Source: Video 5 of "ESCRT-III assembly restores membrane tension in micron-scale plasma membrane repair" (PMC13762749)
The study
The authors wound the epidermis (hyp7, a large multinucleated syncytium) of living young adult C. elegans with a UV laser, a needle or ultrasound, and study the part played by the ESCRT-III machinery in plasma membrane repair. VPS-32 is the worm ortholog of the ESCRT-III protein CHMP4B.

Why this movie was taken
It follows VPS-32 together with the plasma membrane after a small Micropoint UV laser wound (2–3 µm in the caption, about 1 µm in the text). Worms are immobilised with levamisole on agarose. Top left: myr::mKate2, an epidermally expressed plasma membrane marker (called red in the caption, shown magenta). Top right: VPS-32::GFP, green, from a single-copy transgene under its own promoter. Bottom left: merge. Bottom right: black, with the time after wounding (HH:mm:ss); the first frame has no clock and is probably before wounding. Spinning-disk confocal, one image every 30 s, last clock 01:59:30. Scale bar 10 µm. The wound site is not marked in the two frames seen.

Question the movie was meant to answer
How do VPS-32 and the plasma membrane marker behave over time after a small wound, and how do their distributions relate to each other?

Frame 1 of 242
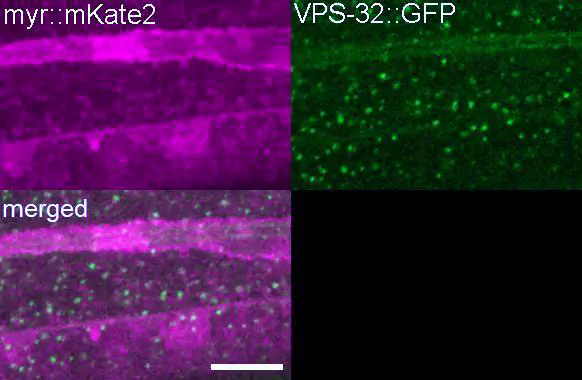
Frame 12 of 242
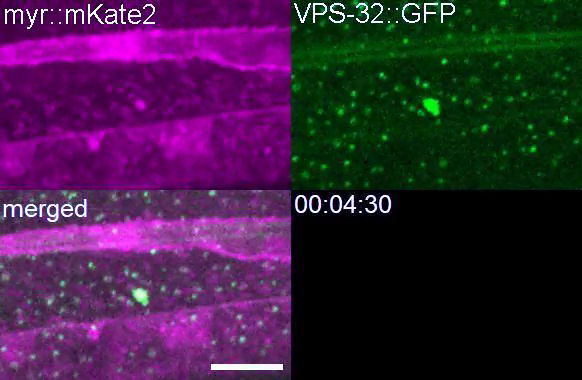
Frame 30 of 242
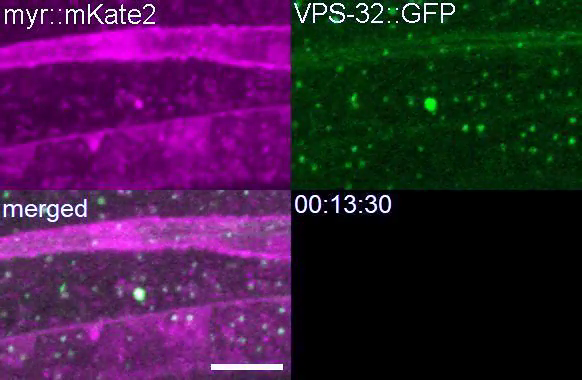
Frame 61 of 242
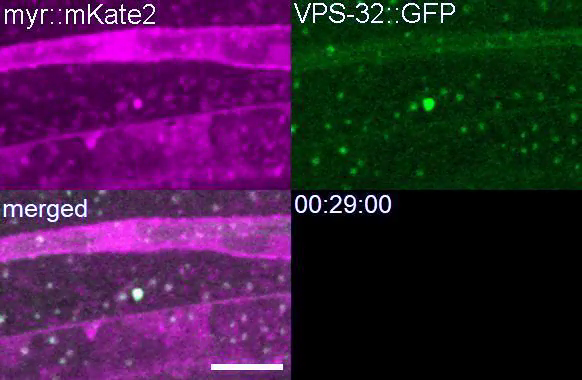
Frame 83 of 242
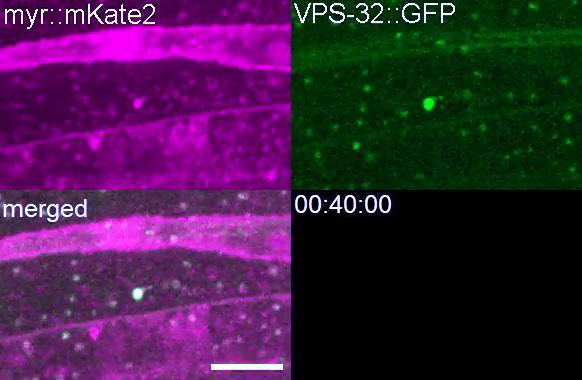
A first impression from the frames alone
Fine membrane speckling appears across the strip within minutes of wounding, well away from the injury. At frame 1 the myr::mKate2 signal in the strip is nearly smooth. By frames 7-12 (2-4.5 min) many faint small spots are visible around the wound and along the strip, and by frames 21-30 they stand out over a darker background. This is faster than the slow gain of large bright spots after about frame 83. Inference: wounding may trigger a rapid, tissue-scale burst of endocytosis or membrane infolding, plausibly through the calcium wave known in wounded C. elegans epidermis, so repair would not be purely local. A focus change between pre-wound and later frames is the main alternative.

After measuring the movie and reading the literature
Membrane speckles sharpen mainly close to wound
In one worm wounded by a laser, the fine membrane dots already present in the skin became sharper within about five minutes, mostly within 5 µm of the wound; farther than 10 µm away the change was no larger than the movie's ordinary fluctuation.

The decisive tests are missing: there is no mock-irradiated worm, no z-stack, no endocytic or calcium marker, and only one small wound with a membrane channel from before wounding. The test that could be run, distance against a null, goes against the reader's wide claim.

The reader saw a smooth membrane become speckled along the strip within minutes, well away from the wound. It was not smooth to begin with. Both pre-wound frames carry mottling, with 19-24 weak spots per 100 µm², much as ten minutes later. Unwounded epidermis in Video 8 is speckled throughout, with steady relative contrast for 20 minutes.

What changes is contrast, close to the wound. Between frames 1-4 and 11-22 it rises x1.45 at 1.4-5 µm, x1.17 at 5-10 µm and x1.11 beyond 10 µm. The same comparison at 37 later start points gives at most 1.11, 1.04 and 1.13, so the near gain stands well out, the middle ring modestly, and the far ring not at all. All 3 strip windows at the wound exceed x1.5; none of the other 17 does. Masking VPS-32 puncta keeps the near gain. In the first 1-2.5 minutes the near gain is only 8%.

Some results cut against a purely local reading. Far contrast is about 10% up at frames 11-18 while line sharpness is unchanged, and the area below the membrane line gains 3-30%. Others cut against any reading: sharpness co-varies with near contrast too (rho 0.57), frame 1 is more flatly coded, and the null comes from the same wounded animal.

Video 6, the large wound, repeats the near gain (1 of 1); most of its far rise follows VPS-32 puncta brightening, though a few isolated membrane blobs appear far away.

My inference is local membrane reorganisation: regrouping of existing domains and gathering of vesicles. The marker cannot separate domains, folds and vesicles. The nearest paper, PMC7043892, already shows membrane domains regrouping and vesicles gathering at laser wounds in this same tissue; such domains exist in unwounded adults (PMC10010689). Local endocytosis, as in endothelial cells (PMC11672324), remains possible.

The source-paper passages, review history and Table S1 do not mention distant speckling after small wounds; no figure image could be opened. What is left as new is a distance profile in one animal.

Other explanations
1. Focus or coding change explains everything: about 15%. For: sharpness co-varies with contrast; frame 1 is flatter-coded. Against: it would not peak at x1.5-1.6 at the wound. For the >10 µm part alone, this or ordinary fluctuation is the leading explanation.
2. Tissue-scale burst of endocytosis or infolding via the calcium wave (the reader's claim): about 5%. For: the 5-10 µm ring exceeds its null; far contrast is about 10% up at frames 11-18 when line sharpness is unchanged; isolated new blobs appear far from the wound in Video 6. Against: >10 µm gain lies inside the null (x1.11; null to 1.13); weak-spot counts nearly flat; mechanism untested.
3. Local clathrin endocytosis around the wound as main cause: about 12%. For: time and place fit PMC11672324. Against: no endocytic marker; myr::mKate2 cannot separate domains, folds and vesicles.
4. GFP bleed-through: unlikely. mKate-GFP correlation near the wound is 0.19-0.34 and the gain survives masking.

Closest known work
Nearest: PMC7043892 (opened by passages; eLife 2020). Laser wounding of hyp7 makes GFP::CAAX and PIP2 membrane domains regroup near the wound within 15-30 s, followed by vesicles below the membrane; RAB-5 vesicles gather in 10-15 min. Same tissue, wound type and local character. Left as new: only a contrast-against-distance measurement with a different marker and a slower rise (about 2.5-7 min), in one animal.
PMC10010689 (opened): membrane domains marked by CAAX and PH-PLC1δ colocalise with meisosomes in unwounded young adults; a likely, untested identity for the speckles.
PMC10176212 (opened): PH::GFP puncta almost colocalise with myr::mKate2 before wounding; both accumulate at the periphery of needle wounds.
PMC11672324 (opened): HUVEC, clathrin endocytosis rises near a laser wound after resealing; its association with exocytic sites is not seen in distant parts.
PMC10667805 (only the abstract passage returned): focal injury inhibits endocytosis.
PMC3839538 (search abstract only): large calcium transients cause massive endocytosis in fibroblasts.

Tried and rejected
Merge panel as a second copy: near x1.22-1.32, far 0.96-1.09, 5-10 µm 0.99-1.15; it speaks against a far gain and weakly against the middle ring, but green detail can leak into red/blue in compressed video, so it is not relied on. Drift: none above 0.1 px. Raw Video 6 rise beyond 31 µm (contrast/mean 14.8 to 21%, line sharpness about flat): largely rejected as a membrane response, because GFP contrast doubles with it and off-GFP contrast is only about 14 to 15-17%. Area below the membrane line gains x1.2-1.3 on the right and x1.03-1.25 on the left: against a purely local reading, or a sharpness change; not decisive.

